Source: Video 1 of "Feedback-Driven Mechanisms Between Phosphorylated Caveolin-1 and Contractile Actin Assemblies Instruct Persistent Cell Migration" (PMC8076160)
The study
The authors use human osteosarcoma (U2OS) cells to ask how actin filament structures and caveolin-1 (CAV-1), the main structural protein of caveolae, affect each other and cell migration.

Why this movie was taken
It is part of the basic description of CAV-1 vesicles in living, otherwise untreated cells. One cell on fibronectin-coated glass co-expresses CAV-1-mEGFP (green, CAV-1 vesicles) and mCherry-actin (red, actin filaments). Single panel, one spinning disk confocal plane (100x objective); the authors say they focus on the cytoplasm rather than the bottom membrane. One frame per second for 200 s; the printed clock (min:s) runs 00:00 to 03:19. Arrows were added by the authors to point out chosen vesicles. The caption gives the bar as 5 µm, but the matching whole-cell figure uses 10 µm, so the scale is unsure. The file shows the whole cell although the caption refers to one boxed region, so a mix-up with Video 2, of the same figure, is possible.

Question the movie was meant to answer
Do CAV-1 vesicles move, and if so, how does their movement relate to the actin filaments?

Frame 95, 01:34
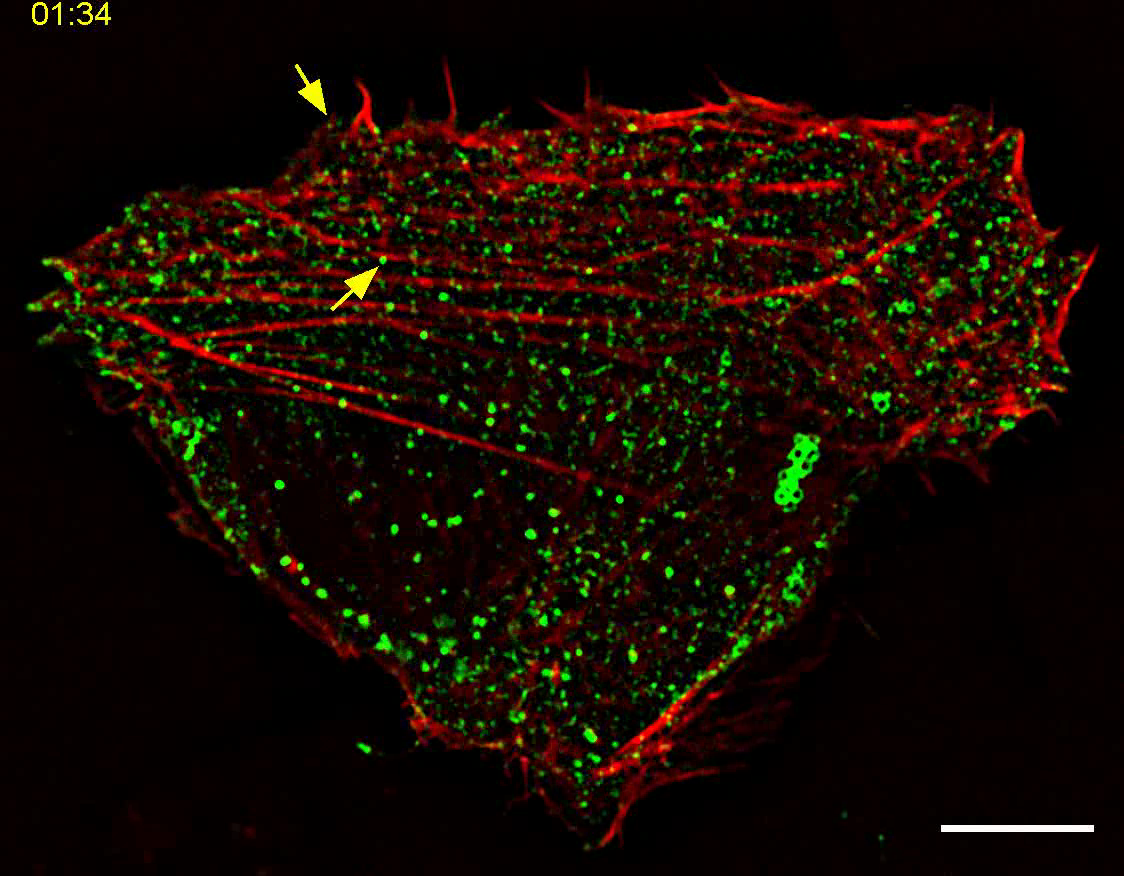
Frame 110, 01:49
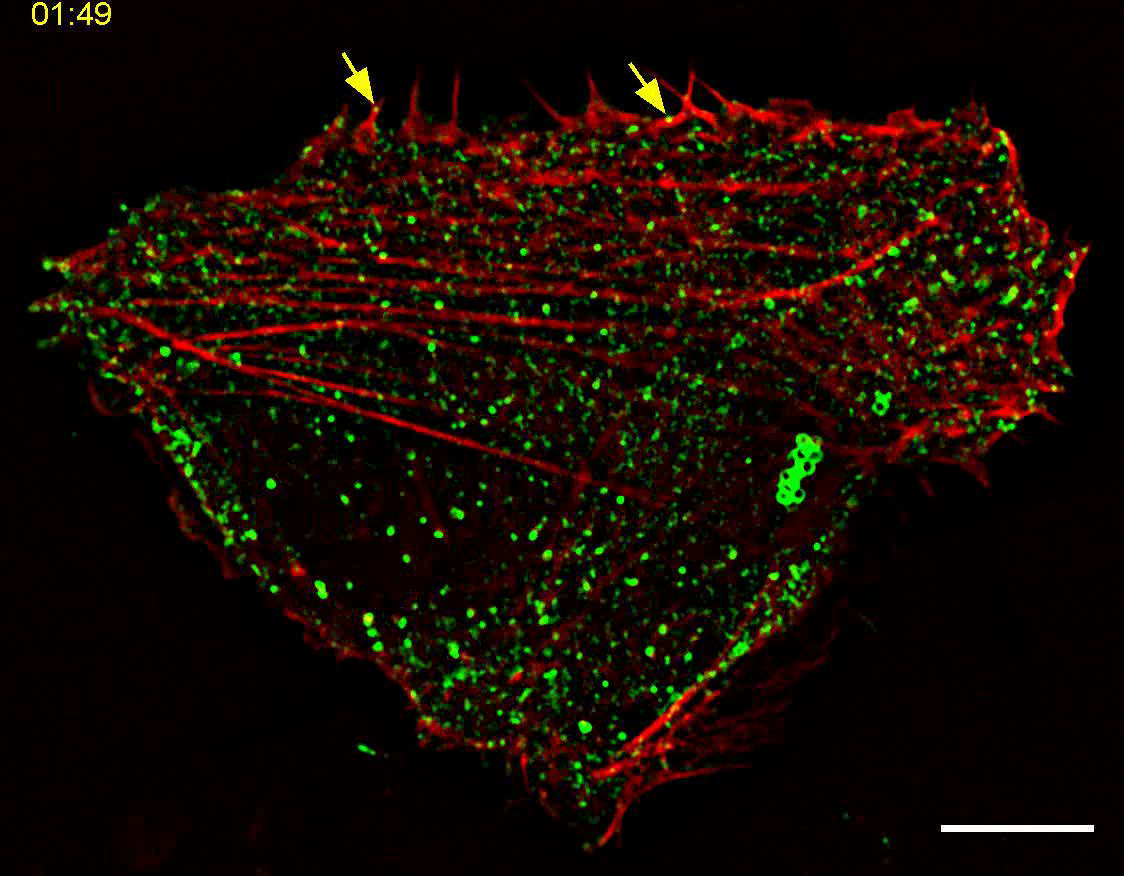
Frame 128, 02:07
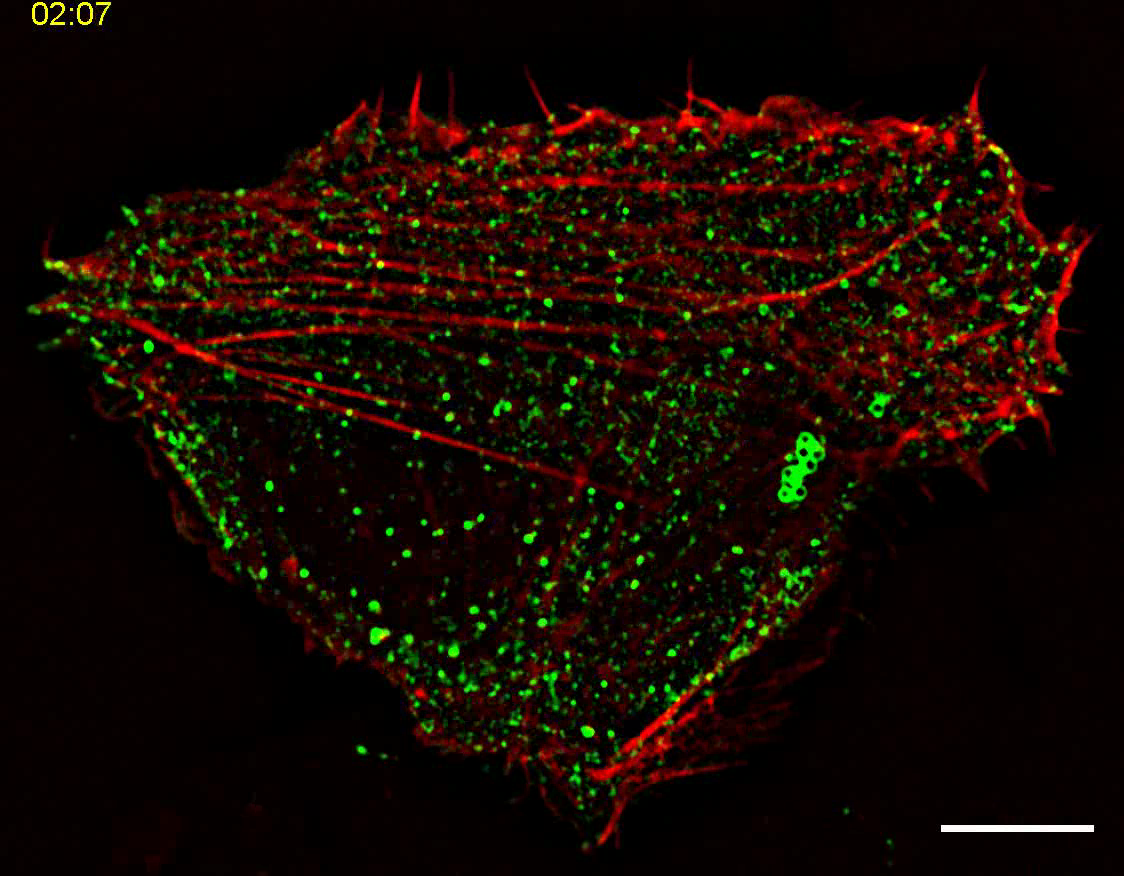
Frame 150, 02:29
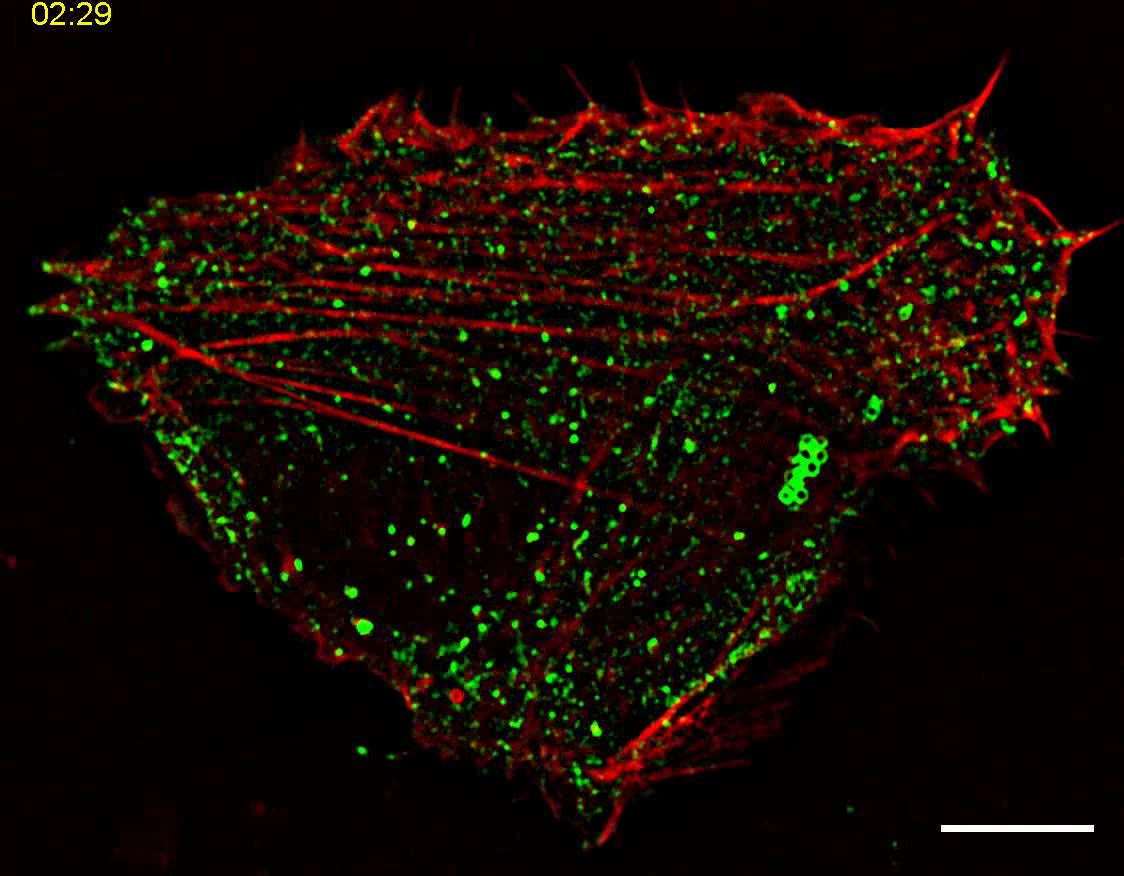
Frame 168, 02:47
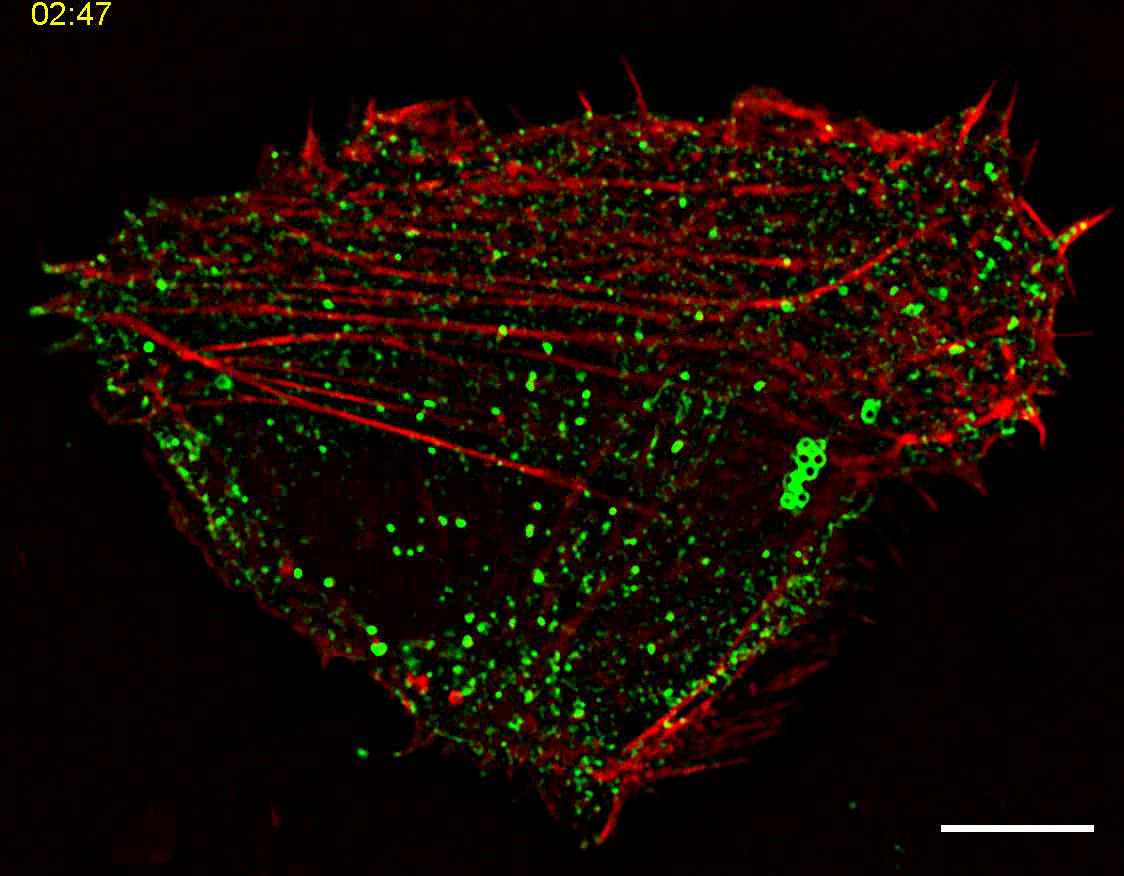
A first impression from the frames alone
Scattered fine CAV-1 puncta become ordered into parallel oblique rows before the nearby fibre fails. Seen: this patch looks unordered in the first frames. Short streaks appear from roughly 01:25-01:59, and clear rows parallel to faint oblique actin strands follow by 02:22 and persist. The ordering begins before the lowest fibre starts to slip at about 02:37, so fibre release did not cause it. Inference: caveolae may be lining up beside newly formed or newly tensed actin strands, running across the main bundles, or along microtubules. Slow focal drift onto a surface that was already ordered would look the same.

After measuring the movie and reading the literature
A few caveolin streaks lengthen near actin
In one patch of one cell, about three caveolin-1 streaks become longer and longer-lasting late in the movie, at a slant broadly similar to faint actin strands already there, but short slanted streaks were present from the start, the dots around them do not measurably line up, and a focus change cannot be ruled out.

The first reader saw fine caveolin-1 (CAV-1) dots in a patch below the main actin bundles turn into parallel oblique rows before a nearby fibre slipped. Only part of this holds.

The evidence against it comes first. Short persistent oblique CAV-1 streaks are in the patch from the start: 7 in frames 1-60, 5 in 61-120 and 5, probably 3 structures, in 141-199. The late ones lie at 43-79 degrees, so they are not strictly parallel. The dots as a population show no significant ordering: pair order rises briefly to 0.04-0.08, within the scatter of control windows (sd 0.067), although a test on synthetic dots shows that 30% in rows would be missed. A larger order change occurs elsewhere in the cell (0.109 against 0.081).

What is seen is that late streaks are longer and last longer (1.9-3.7 um, up to 56 s, against 1.4-2.1 um, up to 30 s). In a window following the inward flow, orientational order rises from 0.00 to 0.08-0.09, with a sustained rise from frame 144, and the best patch window has a higher late order than any of 227 controls. This measure detects elongated objects, not rows of dots. The rise precedes the obvious fibre retreat at frames 170-180 by about 30 s, so visible retreat did not start it; slower slackening could have. Oblique actin strands are visible by frames 41-54, so they were not newly formed at 02:22.

A special late tie to actin is not shown. Pooled streaks had more red on one flank, but by track this is 4 of 5 late, 5 of 7 early and mixed elsewhere; the longest-lasting streak has the opposite sign. Red directly under green is contaminated.

The likeliest explanation is ordinary: a few clusters moving with actin flow lengthen near existing strands (0.4). A change of plane (0.3) and chance grouping (0.25) remain close rivals. Red mesh fades by frame 80, while spot widths and retraction fibres argue against a large drift. One plane and no drug or tubulin data leave cause untested.

The paper shows this cell in Figure 1C with two other boxes and says CAV-1 occasionally aligns with actin; it does not mention this patch. Live caveolar 'filamentous stripes' are already described with cavin-3 in RPE1 cells (PMC11509677). No other opened movie can test repetition. This is a weak single-cell example of a known behaviour.

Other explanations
Focus shift or change of cell height showing a different layer: 0.3. FOR: mottled red below the patch falls from 36-38 to 24-25 by frames 61-80, more steeply than the upper cell (55 to 45), as strands become clear; green over the nucleus falls 9.3 to 6.5; patch green fine-detail index falls 0.072 to 0.055-0.058. AGAINST: spot-width proxies are nearly flat (patch 0.33-0.36, upper 0.32-0.35); retraction fibres stay resolved (contrast 22, 30, 22); ring-row sharpness is flat but saturated; the red change precedes the streaks by over a minute. Debris contrast falls 6.0 to 0.5 but the debris moves, so it is not a clean marker.
Chance grouping of a few bright irregular clusters, picked by eye: 0.25. FOR: streak number does not rise, pair order is within control scatter, a larger order change occurs elsewhere, patch median is low. AGAINST: the late order tops all controls and persists about 55 s, with pattern correlation falling to 0.36 at 10 s and 0.18 at 20 s.
Microtubule tracks or CAV-1 tubules: 0.05, not labelled, not excluded.
Fibre release as trigger: visible retreat comes about 30 s later, but gradual earlier slackening is not excluded.

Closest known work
Nearest: PMC11509677 (opened, passages read). Cavin-3 becomes aligned in 'filamentous stripes' as live RPE1 cells polarise or reorient, read as linkage to F-actin, citing earlier work that caveolae align along actin. Same: linear caveolar rows appearing in a living cell. Differs: cavin-3, RPE1, long cell axis, a longer time course (rear retraction at 160-250 min). Left as new: only a possible lengthening of about three CAV-1 streaks across the main bundles in under a minute, in one U2OS cell, which is not established. PMC8800513 (opened, passages read): CAV-1 in U2OS 'dwelling' and 'go and dwelling' along actin; no row formation in passages read. PMC8076160 (source, opened): occasional alignment on actin. PMC6925243 (Abl-FBP17, rosettes and stress fibres): abstract opening only.

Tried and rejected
Red on one flank of the streaks as evidence for actin association: rejected after per-track testing. Red under green spots: rejected. Fixed-window order: mixes flowing material and, in red, the departing fibre. Substrate debris as focus marker: debris moves. First control set included arrows; repeated without them. Fibre tip tracker jumped after frame 170, so retreat was timed by eye. Streaks in the frame 1-60 mean could be motion trails, but the object tracker finds short oblique streaks then too. A check returned no output and was rerun as a check.

